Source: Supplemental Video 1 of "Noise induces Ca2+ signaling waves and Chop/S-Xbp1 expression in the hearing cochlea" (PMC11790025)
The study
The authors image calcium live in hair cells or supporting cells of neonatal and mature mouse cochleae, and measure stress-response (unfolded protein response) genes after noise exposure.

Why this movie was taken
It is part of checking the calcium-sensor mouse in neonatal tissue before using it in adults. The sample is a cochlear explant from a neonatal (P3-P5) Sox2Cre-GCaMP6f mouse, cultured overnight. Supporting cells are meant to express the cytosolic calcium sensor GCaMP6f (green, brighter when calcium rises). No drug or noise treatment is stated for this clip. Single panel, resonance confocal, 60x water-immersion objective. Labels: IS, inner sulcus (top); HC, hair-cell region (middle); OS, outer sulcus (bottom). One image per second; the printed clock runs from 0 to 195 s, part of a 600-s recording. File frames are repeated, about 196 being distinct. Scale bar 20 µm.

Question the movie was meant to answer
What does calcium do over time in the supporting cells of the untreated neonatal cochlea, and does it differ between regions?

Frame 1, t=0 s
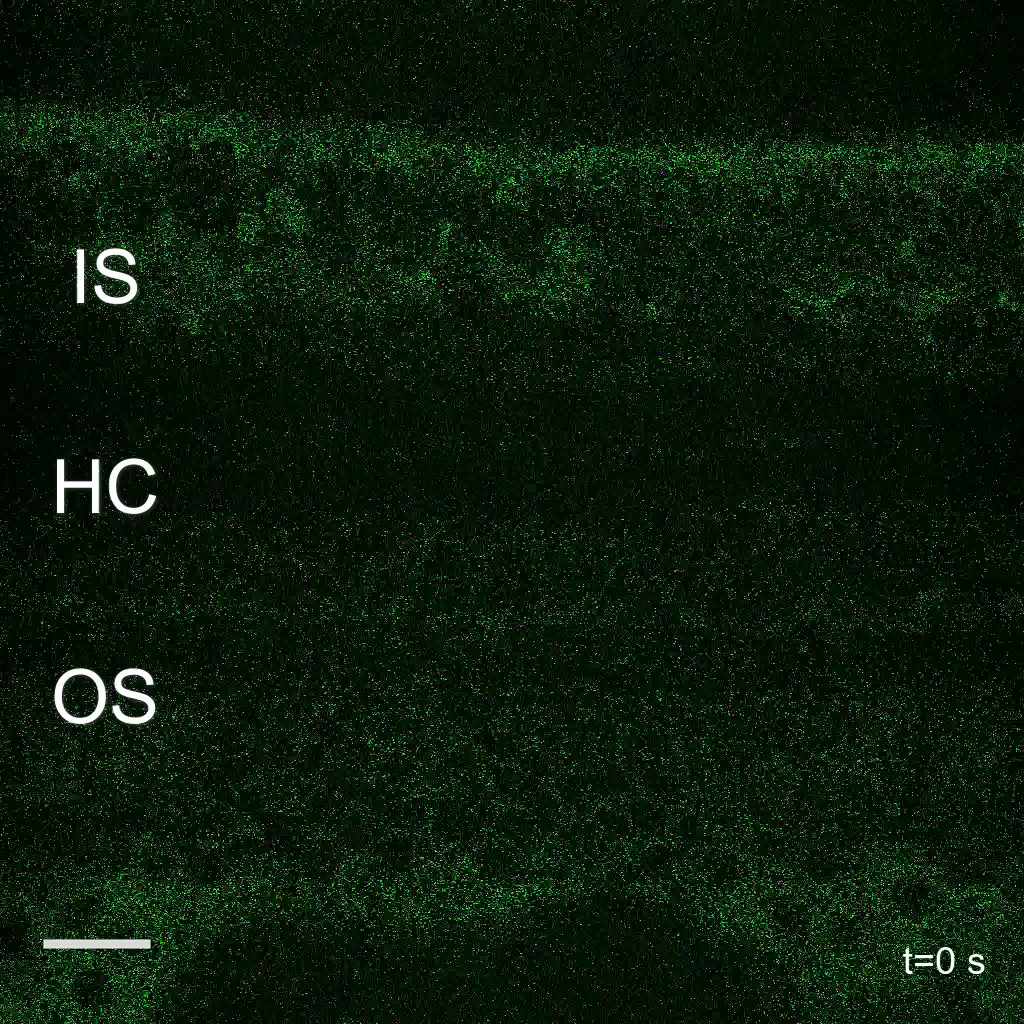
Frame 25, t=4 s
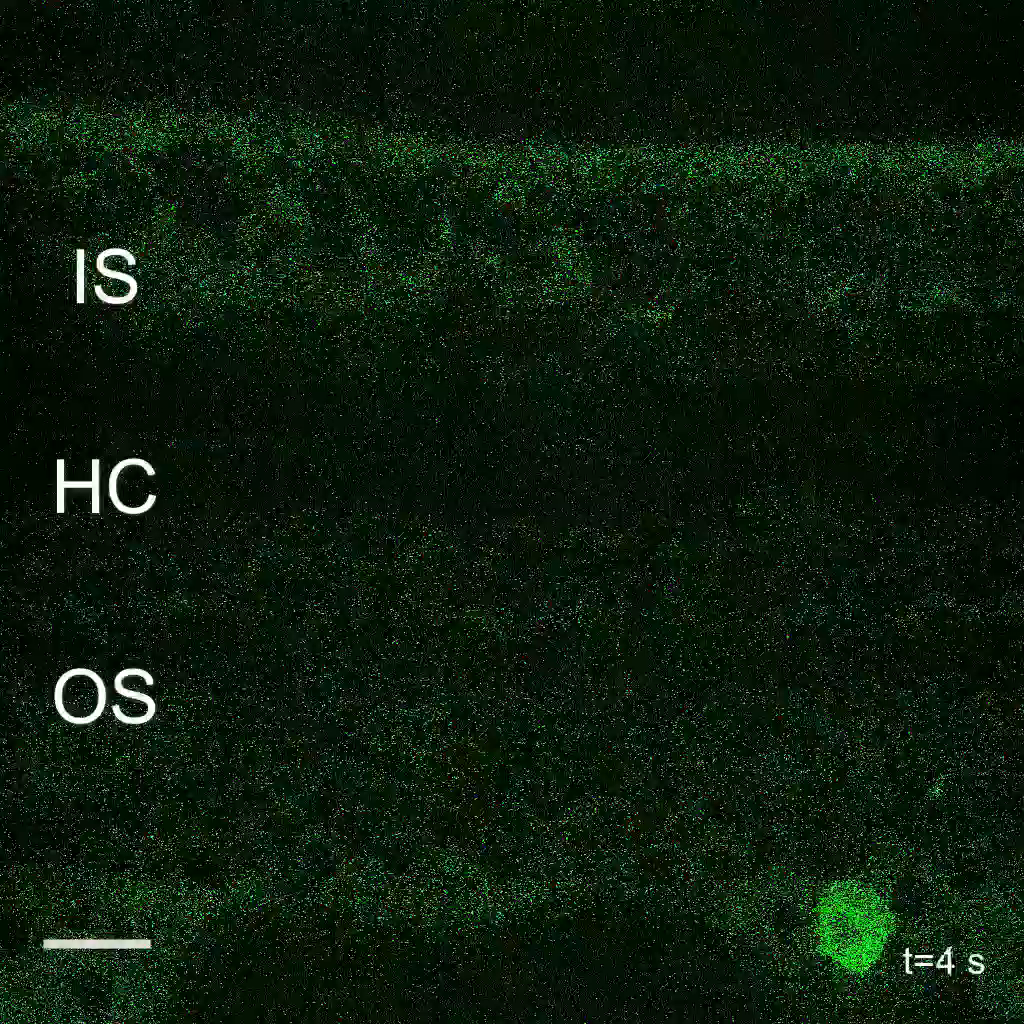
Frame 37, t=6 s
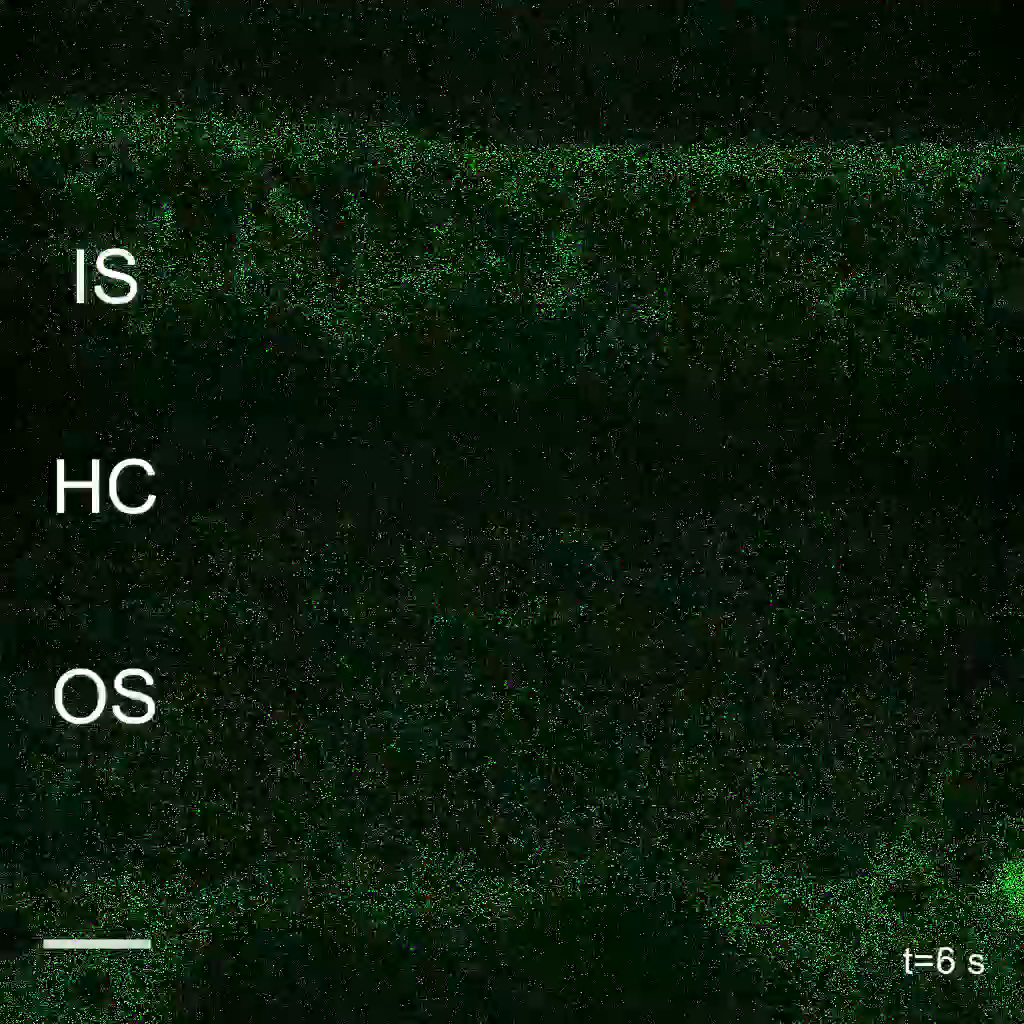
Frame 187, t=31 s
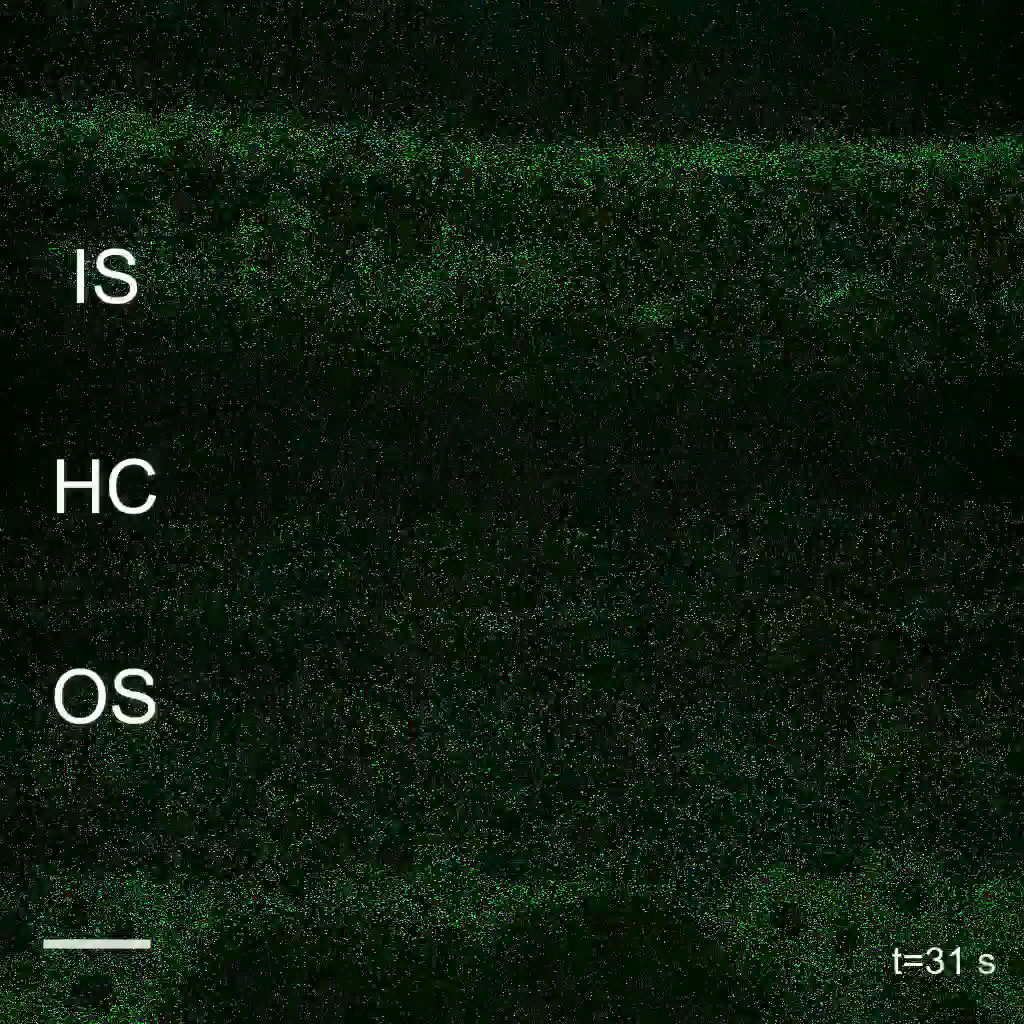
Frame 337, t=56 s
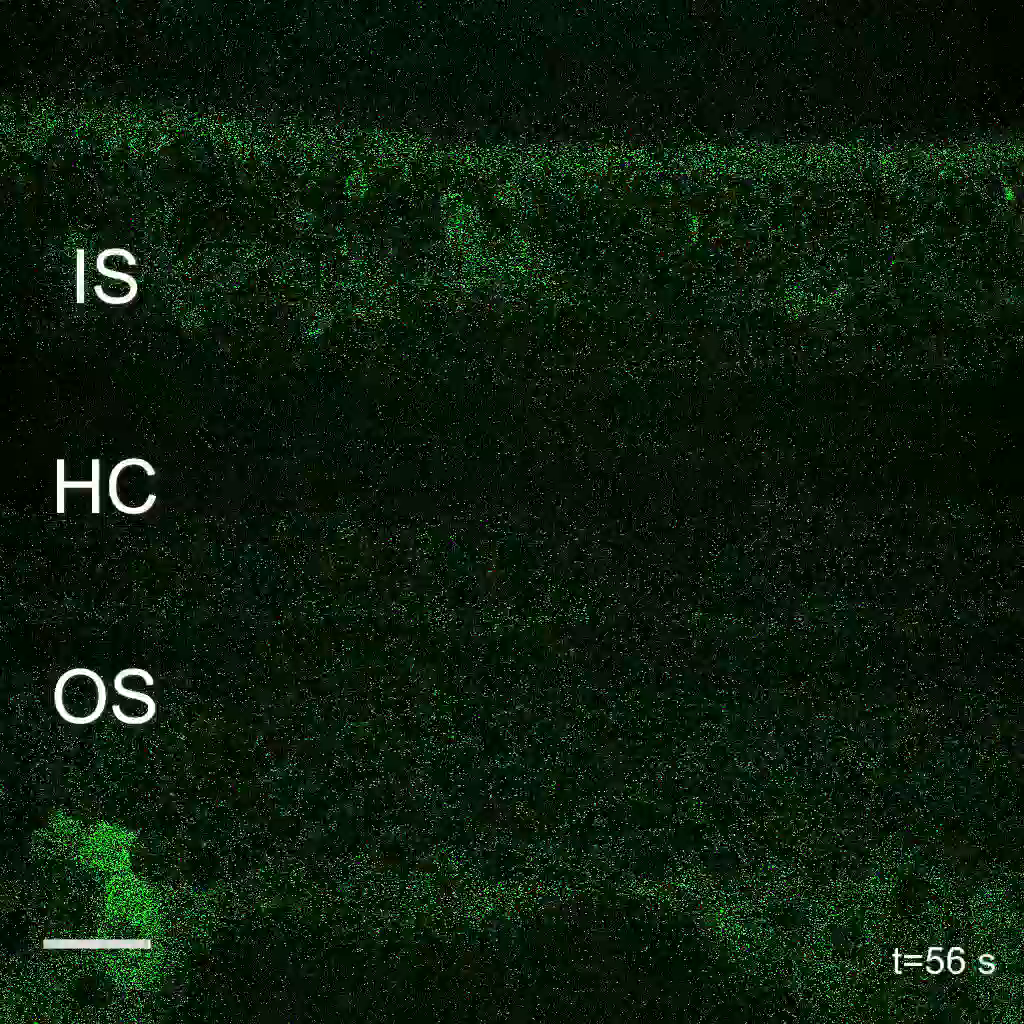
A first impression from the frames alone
Outer sulcus transients are unusually short and fast, so the time base deserves a check. Most outer sulcus cells are bright for a single image, and groups clear within one image, with fronts of roughly 15-40 µm per image. IP3-driven intercellular signals in supporting cells usually last several seconds, and the cited damage-evoked waves start at 10-15 µm/s. Either these cells clear calcium exceptionally fast, or they use a quicker mechanism such as brief entry, or the clock counts images taken more slowly. The clip has about 196 distinct images and the full recording is 600 s, so about 3 s per image would also fit the whole recording. This last reading is only a guess and contradicts the stated one image per second.

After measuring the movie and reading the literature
Outer-sulcus calcium flashes last about one image
In one newborn mouse cochlea, 319 of 347 calcium peaks outside the hair-cell rows stood out in a single one-second image, while none of 36 peaks on the inner side did; the clock is probably right, and the paper already shows these brief flashes.

What could not be tested comes first. There are no raw timestamps, no second neonatal supporting-cell movie, no faster imaging and no calcium removal in this clip. The result concerns one explant, and the cause of the fast signal is open.

In the newborn cochlea, supporting cells on the inner side signal slowly, through ATP and stored calcium. The first reader saw outer-sulcus cells flash for one image and doubted the clock.

The brief flashes are real. Each image is held for exactly six file frames. Of 347 outer-sulcus peaks, 319 exceed half-height in a single image; of 36 inner-sulcus peaks in the same images, none does. The result holds across region size, threshold and baseline (for example 196 of 211 against 0 of 36 for strong peaks). Because both regions share each image, a wrong clock cannot make the difference. Thinning the inner trace three-fold gives only 46% single-image peaks.

Two parts of the description were too strong. Fronts of 15-40 µm per image are the upper part of the range: over 63 links the edge advanced a median 7.5 µm, or 13.6 µm for the 42 that moved forward, and only 4 of 49 new events covered 40 µm at first sight. And 76 of 347 peaks still hold 20% or more in the next image.

The stated second is probably right. Inner-sulcus events last a median 7 images; similar cells elsewhere take 8.5-12.5 s at 21 °C, so 3 s per image would be too slow. The '196 x 3 = 600' match fails for sibling clips with about 97 images. Speed is weaker evidence: published values run from 2 to 22 µm/s, and both regions here move more slowly than the paper's means.

Most of this is in the paper: 27.9 against 15.5 µm/s, spike-like outer-sulcus trace in Fig. 5D, vehicle decay with median 1 s and lower quartile 0 s in Fig. 3D, and apparently a median of 0 s in Supplemental Fig. 4B. What I did not find stated is duration by region, or that much of the decay measure sits at the sampling limit. A 2026 review denies spontaneous waves originating in the lateral ridge, but the source itself reports outer-sulcus waves.

Inferred only: pulses of a second or less, probably about 0.7 image wide in a model that assumes equal amplitudes. Untested: store release or brief entry. Imaging the outer sulcus at 10-30 images per second would settle shape and speed.

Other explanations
1) About 3 s per image (196 x 3 = about 600 s): about 6%. The match looks like coincidence, since sibling excerpts of 600 s have about 97 images, which would then need 6 s each. A 195-s clip fits the 3-min baseline in Methods. Against dismissal: the paper is inconsistent on recording length (20 min or 600 s), and some published neonatal speeds are as low as 2 µm/s. Even at 3 s the inner/outer difference stands.
2) The outer sulcus is just the inner signal, 3 times faster: less likely. Keeping every third image makes inner peaks 46% single-image (n = 98), against 92% for undecimated outer peaks.
3) Frame repeats, splices, saturation or display clipping: not supported. Constant 6-frame hold, 0.2% saturated pixels at one large event (image 74), tails visible at 2%.
4) Region size, threshold or baseline method: not supported.
5) Focus movement: not supported; the same cell outlines recur in place (a check and the overview sheets).
6) Brief entry through the membrane instead of store release: untested, about 25%. Thapsigargin and vanadate both lengthened pooled decay (Fig. 3D-E), which concerns clearance, not the source of the rise.

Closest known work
Nearest: PMC11790025 (opened; the source). Same events, speeds by region, pooled decay times, outer-sulcus spike trace. Left over: only the within-image count by region (319 of 347 against 0 of 36) and the remark on under-sampling.
PMC6077211 (passages opened): inner supporting cells 8.5-12.5 s at 21 °C; nothing on outer sulcus in passages seen.
PMC8455828 (passages opened): P4 Hensen's cells show spontaneous uncoordinated transients at 5 images/s; inner border cells last over 10 s, about 2 µm/s. The nearest independent lateral activity; different cells.
PMC13237392 (passages opened; 2026 review): says no spontaneous waves originate in the lesser epithelial ridge; the movie and source show spontaneous activity lateral to the hair cells.
PMC11695946 (passages opened): in vivo inner waves 22 µm/s.
PMC6312409 (passages opened): adult waves about 7 and 1-2.5 µm/s.
PMC13402436 (passages opened): fast 70 µm/s flash, but in inner supporting cells.
PMC3408374, PMC6484507, PMC7015667 (passages opened): background.

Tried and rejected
Clock text as a timer: it counts images. My earlier view that the movie's outer hand-on rate equals the paper's 27.9 µm/s, and that whole groups usually light in one image: withdrawn after the tracker (63 links, median 7.5 µm; 4 of 49 events at 40 µm or more). Speed as a decisive internal clock: withdrawn, published speeds span 2-22 µm/s. Decimation control: inner peaks become 46% single-image, partway to the outer result. Inner-sulcus cells with steady glow for tens of images are removed by the rolling baseline, so inner durations are if anything under-estimated. Activity after 180 s (possible vehicle addition): 9 region-images, too few to judge. Matching Fig. 3A to later images: not possible in scripts. 8 literature searches surfaced no neonatal outer-sulcus duration; weak evidence of absence.

